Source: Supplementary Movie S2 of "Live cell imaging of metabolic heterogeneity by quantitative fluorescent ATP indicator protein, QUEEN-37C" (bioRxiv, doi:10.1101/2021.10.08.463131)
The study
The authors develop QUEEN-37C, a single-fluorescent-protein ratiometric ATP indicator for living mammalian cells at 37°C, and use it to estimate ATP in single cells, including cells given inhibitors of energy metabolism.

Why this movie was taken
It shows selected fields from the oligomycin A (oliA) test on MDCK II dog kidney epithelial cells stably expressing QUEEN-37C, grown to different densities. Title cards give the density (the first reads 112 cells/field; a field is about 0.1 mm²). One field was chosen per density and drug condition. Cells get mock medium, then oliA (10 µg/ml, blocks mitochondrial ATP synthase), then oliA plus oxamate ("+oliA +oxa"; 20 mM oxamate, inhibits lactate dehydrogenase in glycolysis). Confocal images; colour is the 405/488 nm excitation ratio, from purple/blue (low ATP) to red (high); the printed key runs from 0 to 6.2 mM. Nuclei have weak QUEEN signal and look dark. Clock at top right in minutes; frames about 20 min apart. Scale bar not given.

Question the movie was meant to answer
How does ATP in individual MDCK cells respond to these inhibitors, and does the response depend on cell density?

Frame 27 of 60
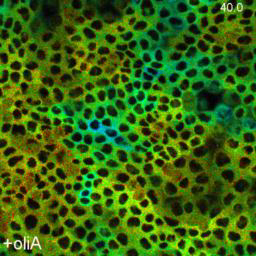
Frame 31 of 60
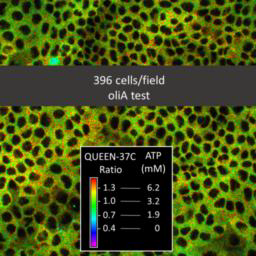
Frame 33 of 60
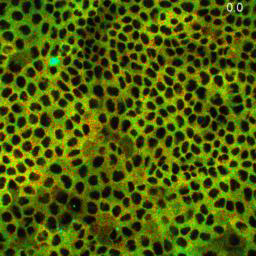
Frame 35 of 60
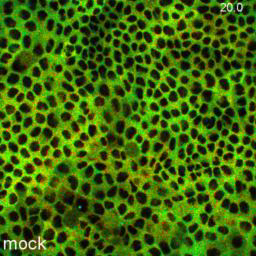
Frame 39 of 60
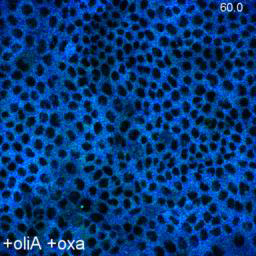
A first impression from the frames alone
Oligomycin reveals multicellular metabolic domains that are nearly invisible at rest. Before oligomycin the dense sheets are fairly even. At 40 min, connected groups of many cells are at about 2 mM or less next to groups at 3 mM or more. The two sparser cultures show almost none of this. The hidden difference therefore lies in how well glycolysis replaces mitochondria, and it is shared among neighbours. Possible causes are inherited clonal state, junctional sharing of ATP or metabolites, local crowding and mechanics, and local glucose or drug access. The pattern is seen; the causes are inferred.

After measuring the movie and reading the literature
Oligomycin reveals low-ATP islands in crowded kidney cells
When mitochondrial ATP production is blocked in crowded sheets of kidney cells, ATP falls in islands of neighbouring cells that resting ATP predicts poorly; the source paper already reports and measures these islands.

What could not be tested comes first: there is no washout, flow, lineage label or junction block, so the cause of the islands is open.

An epithelial cell can make ATP in mitochondria or by glycolysis. Oligomycin removes the first source, so a cell whose ATP then falls was relying on mitochondria, or cannot raise glycolysis enough.

The observation holds. I read ratios from the printed colour key around each nucleus. In mock medium cells in all six S2 fields are close to uniform (SD 0.034-0.053). After oligomycin the spread hardly changes at 208 cells/field but rises to 0.12-0.17 in the four dense fields. Low cells adjoin one another beyond every shuffle in 5 of 5 dense oligomycin fields, four in S2 and one in S1. Moran's I in S2 is 0.50-0.65 after removing field-wide trends, fading by three to four cells.

Some measurements trim the claim. Only 1-18% of cells are below 2 mM. The size of the largest connected group beats shuffling only at some cut-offs. Rest is not patternless: weak clustering (0.33-0.38) is already there at low contrast. Resting ATP predicts the islands weakly, above chance in 3 of 4 S2 fields and not at all in S1.

In S1's dense field the islands are present in the first oligomycin frame and the same cells stay low for about 20 minutes (rho 0.88); the sparse S1 field shows none. S3 shows patchy responses to oxamate at intermediate density.

The likeliest cause is a shared local dependence on mitochondria. This is inference: ATP level is not flux, and common descent cannot be told from signalling. The authors raise both, and note that MDCK II reportedly lacks gap junctions. Cell area explains little. Uneven drug access is unlikely but not excluded.

This is not new. The paper says oligomycin-responding cells form 'clusters or islands', and Figure 5 measures them by autocorrelation with the shuffle the first reader proposed: about 50 um, 2-3 cells. Figure 4D-E shows the even rest, the divergence and the spread widening with density. The images of Figs S3-S4 are not in the supplied PDF.

One exploratory result remains: cells lowest under oligomycin fell last when oxamate was added in S1's dense field (rho -0.58; detrended -0.45), and ranked higher in the 611 field (-0.46), but not in three other dense fields; the oxamate-first field gave no inversion. Uneven drug arrival is a strong rival. Minute-by-minute imaging of several dense fields under flow would decide.

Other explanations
1. Shared descent (about 40% as the source of likeness). For: compact islands. The line is clonal, so a heritable non-genetic state is needed. Untested.
2. Signalling or mechanics between neighbours (about 40%). For: the authors' mixed two-colour ES colonies favour communication, in another cell type. Gap-junction sharing weakened: MDCK II reportedly lacks gap junctions (source discussion). Untested.
3. Local crowding. Weak: rho of ratio with apparent area under oliA +0.13 to +0.28 in dense fields; the paper says area does not dictate response.
4. Uneven drug or glucose access (about 10-15%). Against: sharp-edged islands lasting about 20 min in 1 field. Not excluded without flow.
5. pH. The authors measured pH-corrected ATP in a dense oliA test (legend) and call the effect negligible at pH 7-8; not rechecked.
6. Brightness, drift, shading, splice. Not supported: ratio against brightness rho -0.05 to -0.32 (the -0.32 at 396 is not nil), trend removal keeps I, shifts up to 7 px, frames are plain duplicates.
7. Cell cycle: authors found an effect much smaller than the heterogeneity, for oxamate only.

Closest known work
Nearest: the source preprint 10.1101/2021.10.08.463131 (opened): same cells, drug, islands and shuffle test. Left as new: nothing in the main claim; only the small additions that rest shows weak low-contrast clustering and predicts islands poorly.
PMC12571905, Nature 2025 (opened, passages): MDCK II, Queen37 and oligomycin; crowded cells with least energy are extruded. Differs: single extruding cells, not islands.
PMC5327728, Mol Syst Biol 2017 (opened, passages): clusters of glycolytic cells among oxidative ones in colon tumours, Wnt reaction-diffusion; fixed stain, no ATP.
PMC4185378 and PMC3209442 (not opened; search entry only): ATP diversity in bacteria with original QUEEN; MDCK strain review.

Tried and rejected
Artefacts (brightness, shading, drift, duplicate frames): not supported. Cell area as main driver: weak. Resting ATP as predictor: weak, above null in 3 of 4 S2 dense fields, null in S1. 'No pattern at rest': rejected. Raw Moran's I as the dense/sparse discriminator: rejected, since sparse and mock frames also score 0.4-0.7 before detrending. Connected-group size as sole test: cut-off dependent, so neighbour-pair counts were added. ATP-order inversion as a general rule: rejected, 2 of 5 dense oliA fields and 0 of 1 oxamate-first field tested. Searches found no separate report of such islands in MDCK.

